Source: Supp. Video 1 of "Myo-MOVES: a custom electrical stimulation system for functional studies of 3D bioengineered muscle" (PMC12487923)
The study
The authors build a device that sends electrical pulses through graphite electrodes to chosen wells of a 24-well plate, and use it on 3D skeletal muscle tissues. These are made from immortalised human muscle precursor cells (healthy control or Duchenne muscular dystrophy) in a fibrin and Matrigel matrix, in a PDMS mould with two flexible vertical pillars, differentiated for at least 7 days. The donor type is not stated for this movie.

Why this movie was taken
It is an example of the recordings used to measure force, in which the position of a PDMS pillar is tracked. Single brightfield panel, no fluorescent marker. Stimulation is 1 Hz if this is Video 1; the standard signal is 10 V square pulses, 1 ms wide. Scale bar 200 µm. The frame interval and the times when pulses are on are not given.

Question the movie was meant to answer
Does the pillar move during electrical stimulation, and if so, how far and with what pattern over time?

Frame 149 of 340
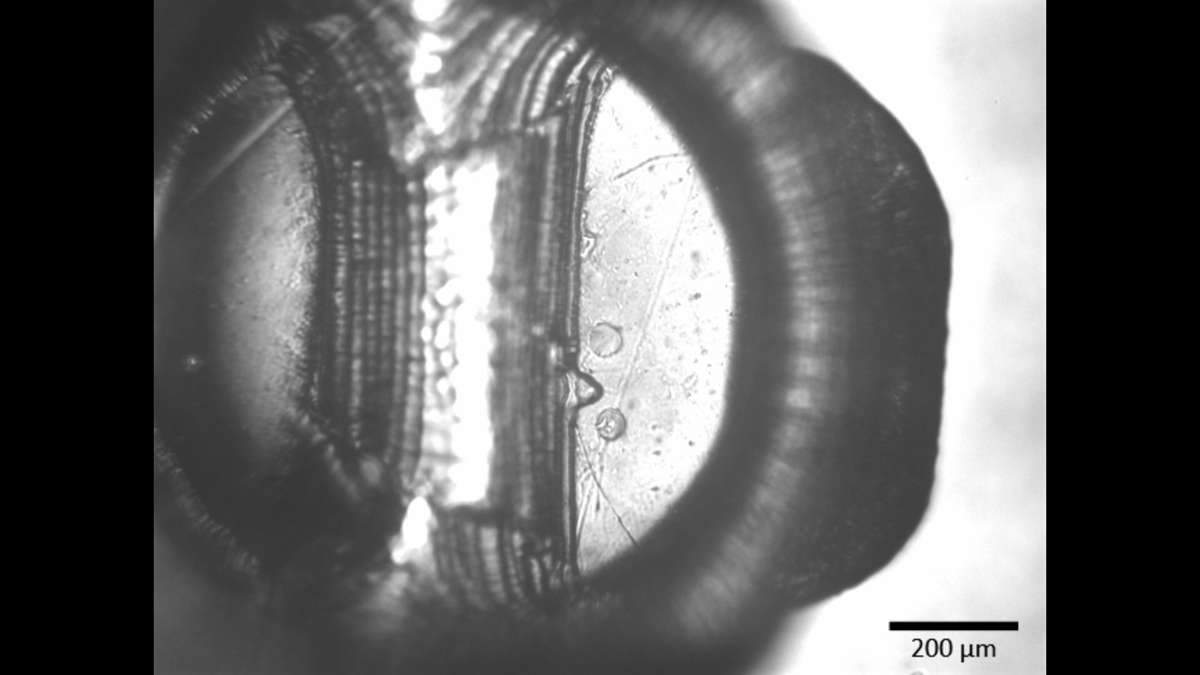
This is an engineered human skeletal muscle held at its ends by two flexible PDMS pillars, and we are looking at one pillar. Precursor cells fused in the fibrin-Matrigel gel into multinucleated myotubes, which the anchors encourage to align along the line between the pillars. The dense, smooth-edged mass bulging beyond the pillar's rounded rim is probably the end of the tissue looping around its anchor; the layered ridges and bright central block look like moulded PDMS rather than cells.

In skeletal muscle generally, a field pulse depolarises the myotube membrane, voltage-sensing Cav1.1 opens RyR1, and calcium released from the sarcoplasmic reticulum lets myosin pull on actin. Calcium is then pumped back and the fibre relaxes. Myotubes shortening together would bend the pillar toward its partner, and its elasticity would return it, so displacement reports force. At 1 Hz, human myotubes usually have time to relax between pulses, so separate twitches are expected rather than a fused tetanus.

For now the tissue is intact and still anchored, its margin smooth and untorn, probably under some passive tension. A single frame from mid-recording cannot show whether it is at rest or mid-twitch, so this pillar position is only a provisional reference.

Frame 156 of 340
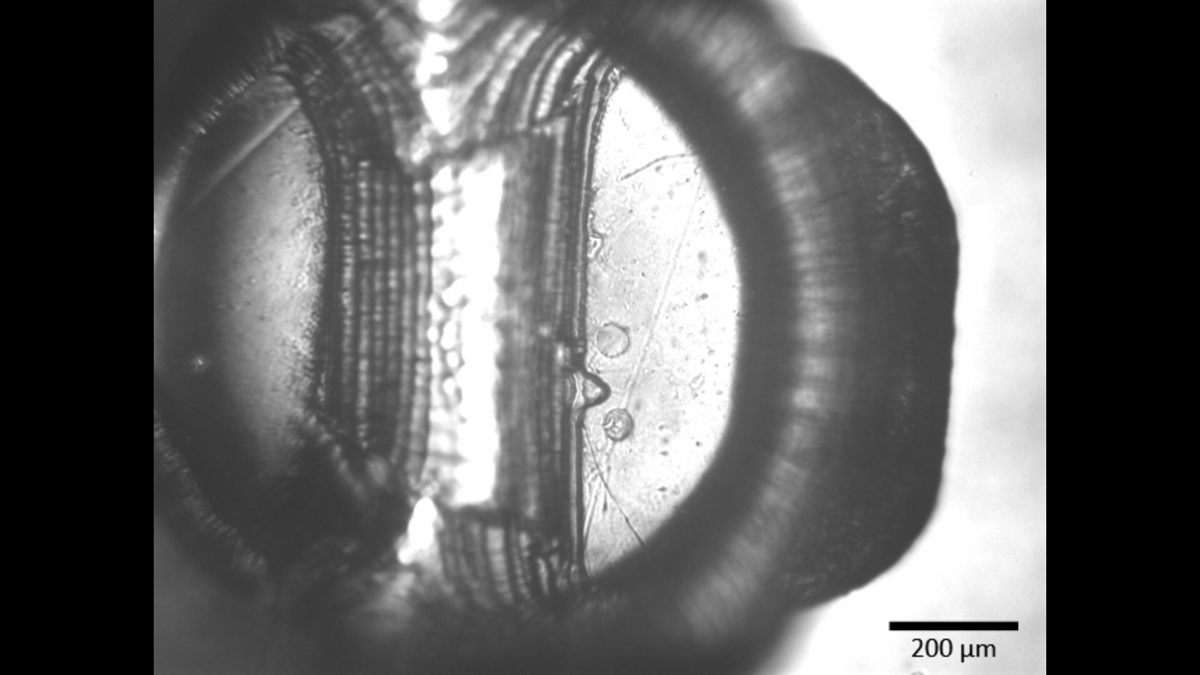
The muscle finishes a twitch and starts relaxing. The pillar and its tissue collar first move about 4 µm further inward, turn at frames 150-151, then move roughly 15 µm outward, ending about 11 µm from where they began. The return slows toward the current frame. Rim, inner marks and tissue edge travel nearly together, so the tissue is not slipping on its anchor. Specks floating in the medium follow the tissue, but one farther out moves only about half as far, as dragged fluid would; a stage shift would carry everything equally.

I read outward as relaxation because the tissue loops around this side, placing the unseen partner pillar opposite. Frame 149 was therefore probably late in the rise, close to peak shortening rather than rest, and is a poor zero-force reference.

Underneath, SERCA is probably returning calcium to the sarcoplasmic reticulum, so thin filaments switch off, myosin detaches and the bent PDMS springs back. The slowing return would fit tension decaying as the pillar unloads. Pulse timing is not shown, so one stroke cannot establish 1 Hz pacing.

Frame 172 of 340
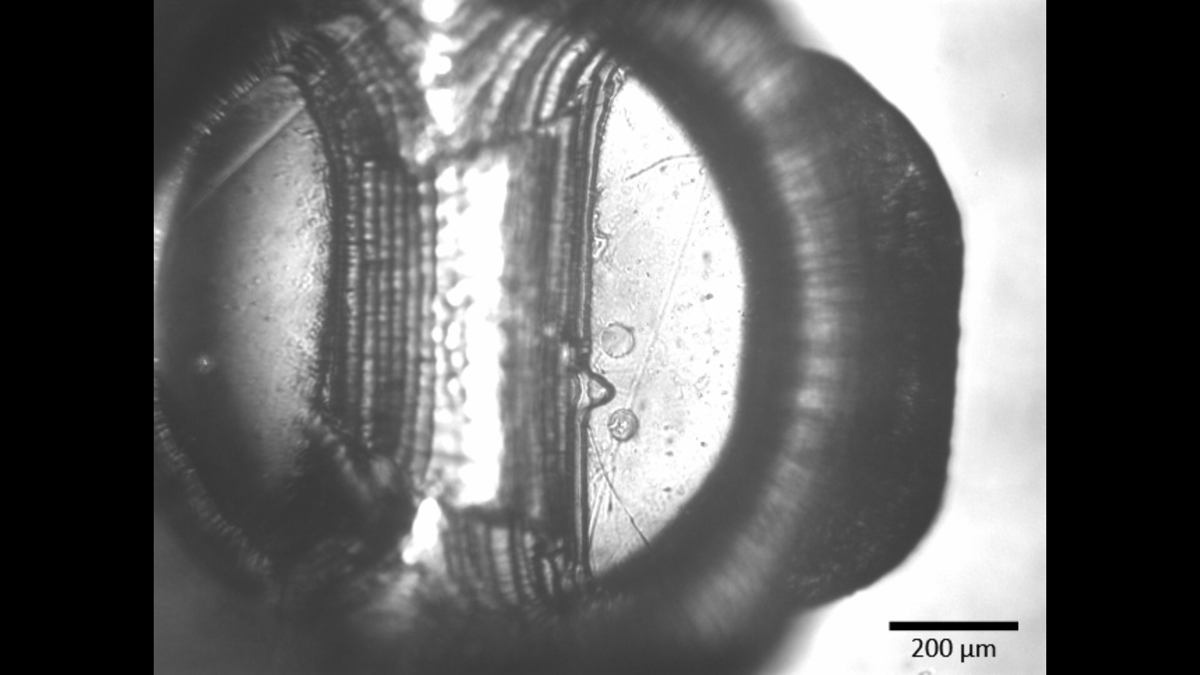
The muscle completes most of its relaxation and settles near a resting length, with no new contraction. The pillar moves a further 7-8 µm outward; most of this comes by about frame 161, and only a micrometre or two of creep follows. Added to the earlier stroke, the return from peak shortening is roughly 23 µm, so frame 156 was still partly contracted and frame 172 is a better rest reference.

The fast-then-slow course is what I would expect as calcium leaves troponin, cross-bridges detach and the bent PDMS stretches the myotubes back. The final creep could reflect residual cross-bridges or slow viscoelastic yielding of the matrix; brightfield cannot separate them. Rim, inner marks and tissue margin shift by similar amounts, so the collar stays attached without visible slippage.

The plateau argues against fused tetanus and fits a discrete twitch, but pacing at 1 Hz needs another pull and a known frame interval.

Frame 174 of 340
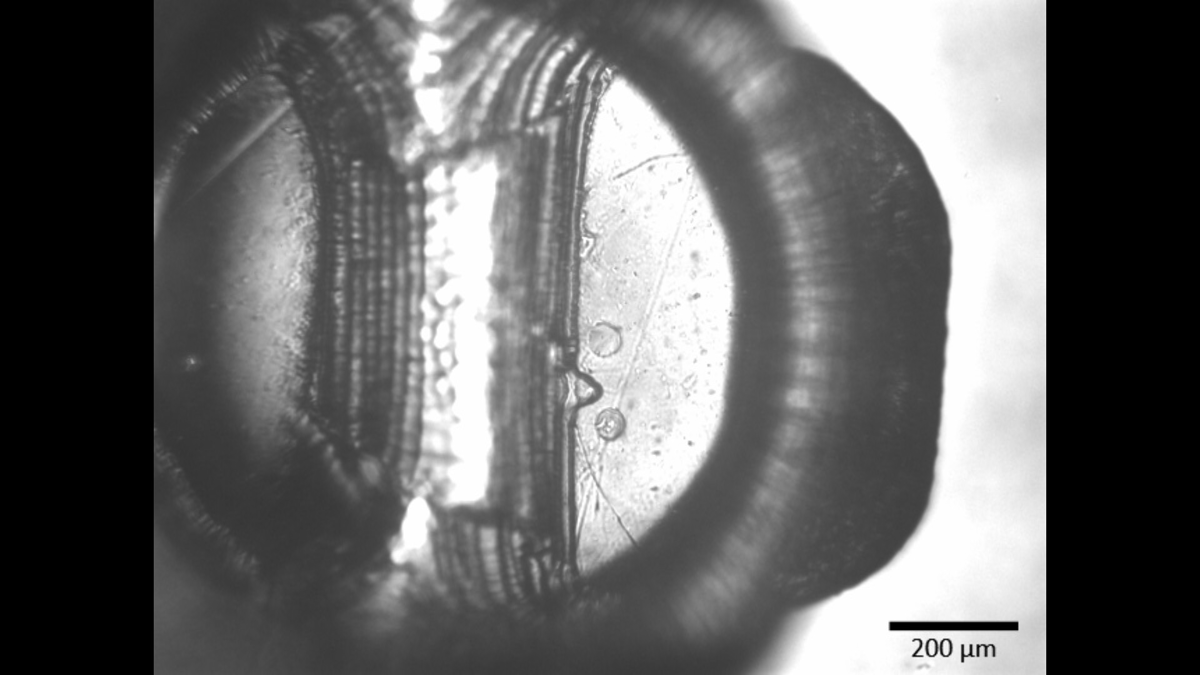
The muscle contracts again: its myotubes shorten together and bend the pillar back inward by roughly 20 µm in two frames. About 8 µm comes in the first step and 12 µm in the second, so the pull is still building and frame 174 need not be its peak. Tissue margin, pillar rim and inner marks move by similar amounts, so force still passes through a firmly attached collar. Specks in the medium are dragged along, less so farther from the tissue, which again points to a moving tissue rather than a moving stage.

This pull recovers most of the earlier 23 µm relaxation, which took far longer. That asymmetry fits twitch physiology: in skeletal muscle generally, RyR1 releases calcium almost at once and cross-bridges load quickly, whereas SERCA clears calcium more slowly. The abrupt, coordinated onset from a plateau probably follows a pulse, though spontaneous activity cannot be excluded without a pulse marker.

A second discrete twitch supports repeated activation, with frame 172 as the resting reference. If pacing is 1 Hz, the spacing would imply very roughly 20-25 frames per second.

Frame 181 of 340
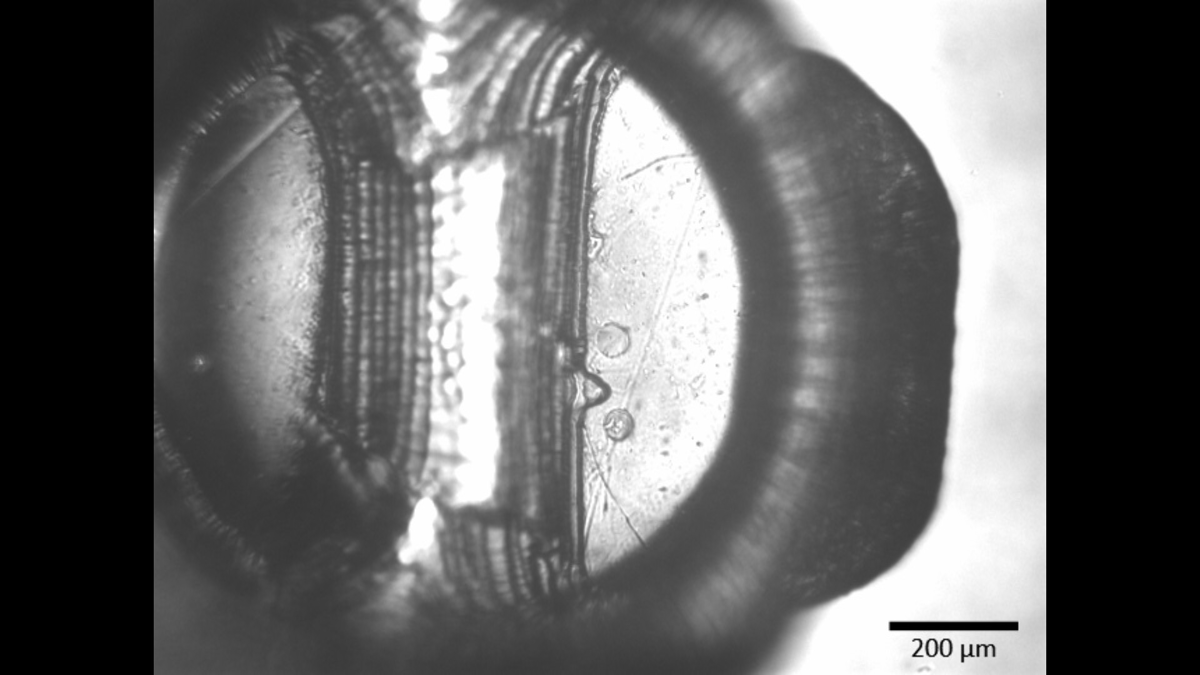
The muscle reaches the peak of its second twitch and relaxes. The pillar is pulled in only about 3 µm beyond frame 174, holds through frames 175-176, then moves outward by roughly 16 µm, leaving perhaps 7 µm to the resting position. Adding the earlier rise gives a total pull near 23 µm, about the same as the first relaxation, so the myotubes show no obvious fatigue or potentiation across these two contractions.

The brief peak is probably where falling calcium lets cross-bridge detachment catch up with attachment; as SERCA lowers calcium further, the bent PDMS stretches the myotubes back. Rim and tissue margin return almost together, so the collar still holds.

Turnover and partial return closely repeat frames 149-156, now about 25 frames later. This regularity strengthens the case for paced twitches and narrows my estimate to about 25 frames per second if pacing is 1 Hz. A regular spontaneous rhythm remains possible without a pulse marker.

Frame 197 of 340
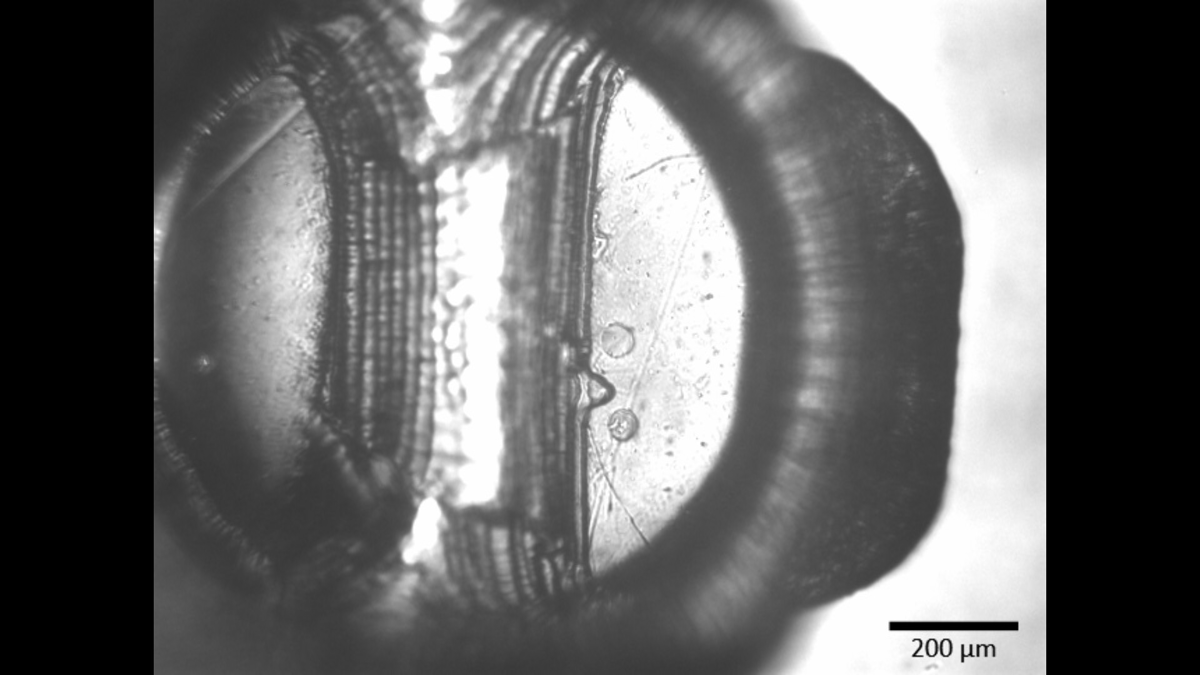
The muscle completes its second relaxation and then rests, with no further contraction. The pillar moves the remaining 6-7 µm outward, most of it by about frame 184-186, then creeps a micrometre or two and holds still to frame 197. That closes the gap left at frame 181, so the tissue is back close to its frame 172 length.

This repeated return means tension is not visibly accumulating between twitches. SERCA probably clears enough calcium for nearly all cross-bridges to detach before the next activation, leaving the pillar's elasticity balanced against passive tissue tension. A rising baseline would have suggested incomplete relaxation or the start of summation, and none appears here. Tissue margin and pillar marks again shift alike, so the collar has not slipped.

The quiet plateau, free of extra pulls, suits muscle waiting for an external pulse. Frame 197 sits 25 frames after the last pre-twitch rest, so regular pacing predicts a new pull almost immediately; a long delay would weaken that reading.

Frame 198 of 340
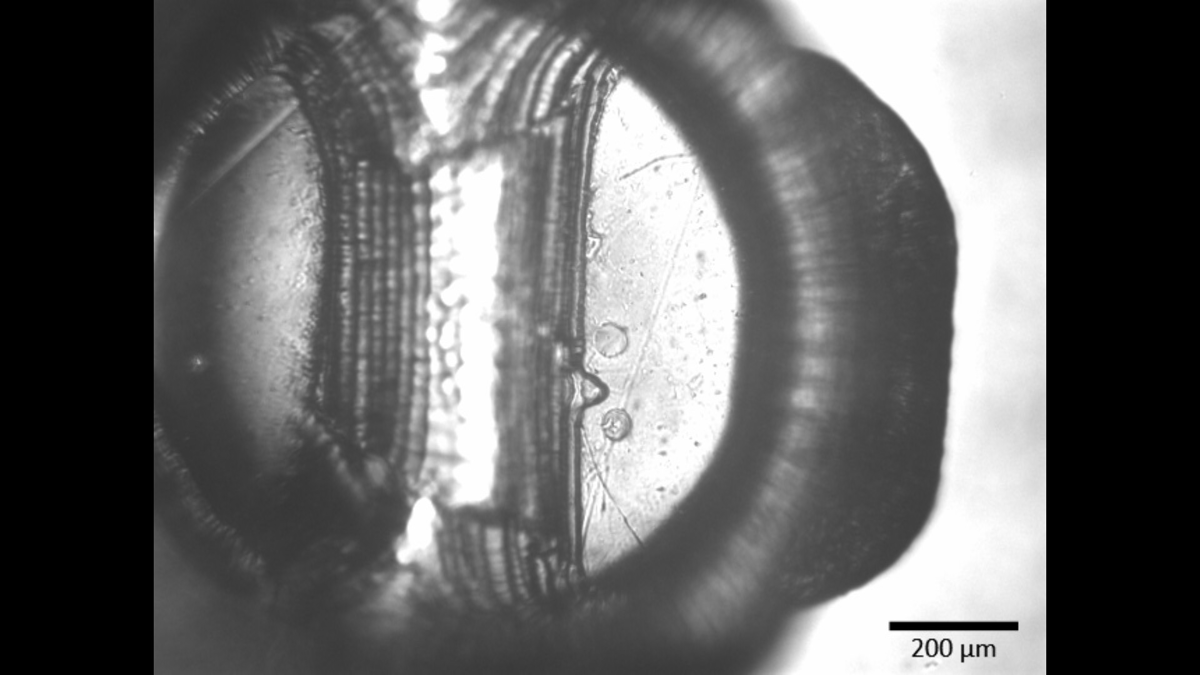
The muscle starts a third twitch right on schedule: from rest, its myotubes pull the pillar inward by roughly 10 µm in a single frame. The tissue margin, the pillar's inner marks and its rim all shift by about 8-11 µm, so the contracting tissue carries its anchor with it and the collar still holds.

This first step resembles the 8 µm that opened the previous twitch, and it comes 25 frames after that onset, as predicted. Such regular timing makes external pacing more likely, though a steady intrinsic rhythm remains possible. It also supports about 25 frames per second if pacing is 1 Hz, but the interval in seconds is not measured here.

So much movement within one frame suggests that many myotubes activated almost together, probably as the field depolarised them and RyR1 released calcium. The step covers a little under half of the earlier 23 µm stroke, so tension is probably still rising. The twitch's strength cannot be judged until it peaks.

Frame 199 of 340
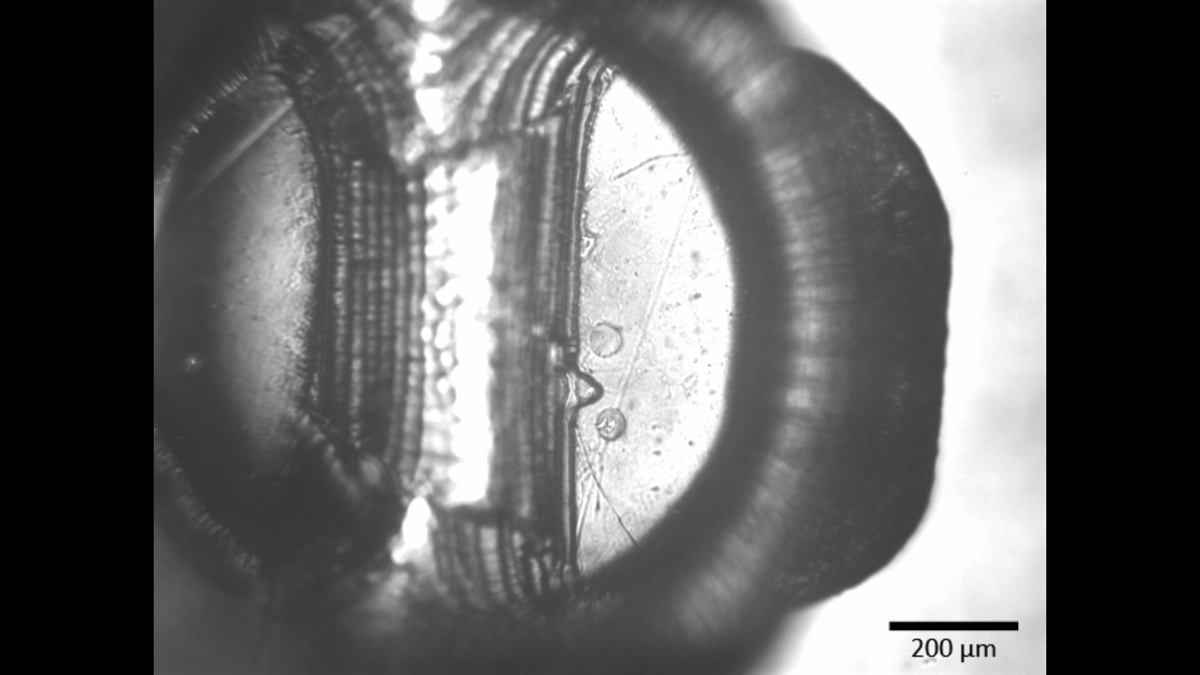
The muscle keeps pulling through the rise of its third twitch: the pillar bends inward by another 9 µm or so, bringing the total to about 19 µm in two frames. This nearly matches the 20 µm reached at the same stage of the second twitch, so recruitment and early force look reproducible. The split, about 10 then 9 µm rather than 8 then 12, is within measurement error or could reflect where the pulse fell between frames.

If pacing is 1 Hz with 1 ms pulses, a frame lasts about 40 ms, so the myotubes are still shortening after the pulse has ended. Released calcium and loading cross-bridges, not the field itself, are probably sustaining this pull.

Pillar rim, inner marks and tissue margin again move almost equally, with no visible slippage of the collar. About 4 µm remains to the earlier 23 µm stroke, so the peak is probably close but not yet shown.

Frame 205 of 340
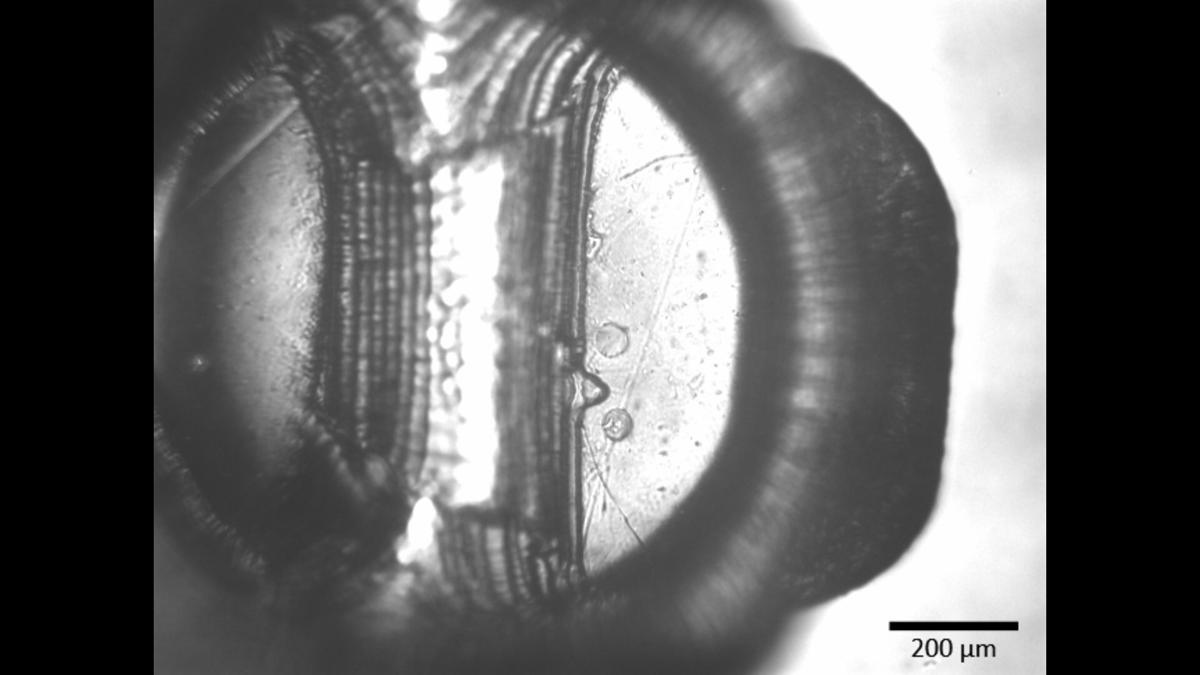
The muscle reaches the peak of its third twitch and is now well into relaxation. Its myotubes draw the pillar only another 3-4 µm inward, hold it through frames 200-201, then let it move about 13 µm outward by frame 205, with roughly 9 µm left to rest. The total pull is about 22 µm, within half a micrometre of the first two, and it peaks 25 frames after the second twitch's plateau, so a third contraction shows no clear fatigue, potentiation or drift in timing.

The brief hold is probably where cross-bridge attachment and detachment balance. The pillar starts back slowly and then faster, reaching half-return between frames 204 and 205, about four frames after the peak. Bent PDMS alone should recoil quickly, so this gradual release probably reflects tension still held by the myotubes as SERCA lowers calcium and cross-bridges let go. At an assumed 25 frames per second, half-relaxation would take very roughly 160 ms. Rim and tissue margin move together throughout, so the pillar's motion still reports the whole collar's pull.

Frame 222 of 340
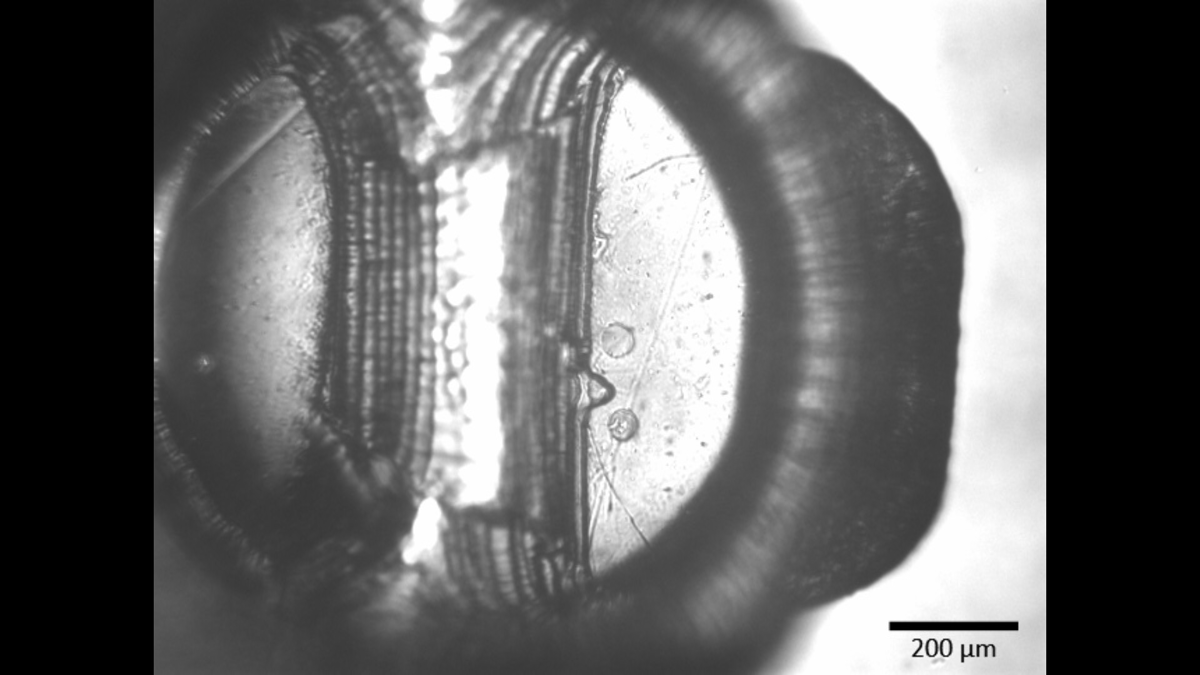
The muscle finishes its third relaxation and rests again, with no further pull. The pillar covers the remaining 9 µm or so outward, nearly two-thirds of it by frame 208 and most by frame 211, creeps the last micrometre or so and then holds still to frame 222. The decelerating approach probably reflects the last cross-bridges detaching as SERCA clears calcium, with viscous drag from the matrix contributing. Tissue margin and pillar marks finish shifted by nearly equal amounts, so the collar remains attached.

Three contractions have now ended at nearly the same length, with no visible build-up of resting tension. Each twitch takes roughly 13-14 frames from onset to near-rest, leaving 11-12 quiet frames. At the assumed 25 frames per second, that is about half a second of mechanical activity. Pulses faster than about 2 Hz would therefore probably begin to summate, and 50 Hz should fuse, though this movie does not test that. Regular pacing predicts a fourth onset at frame 223.

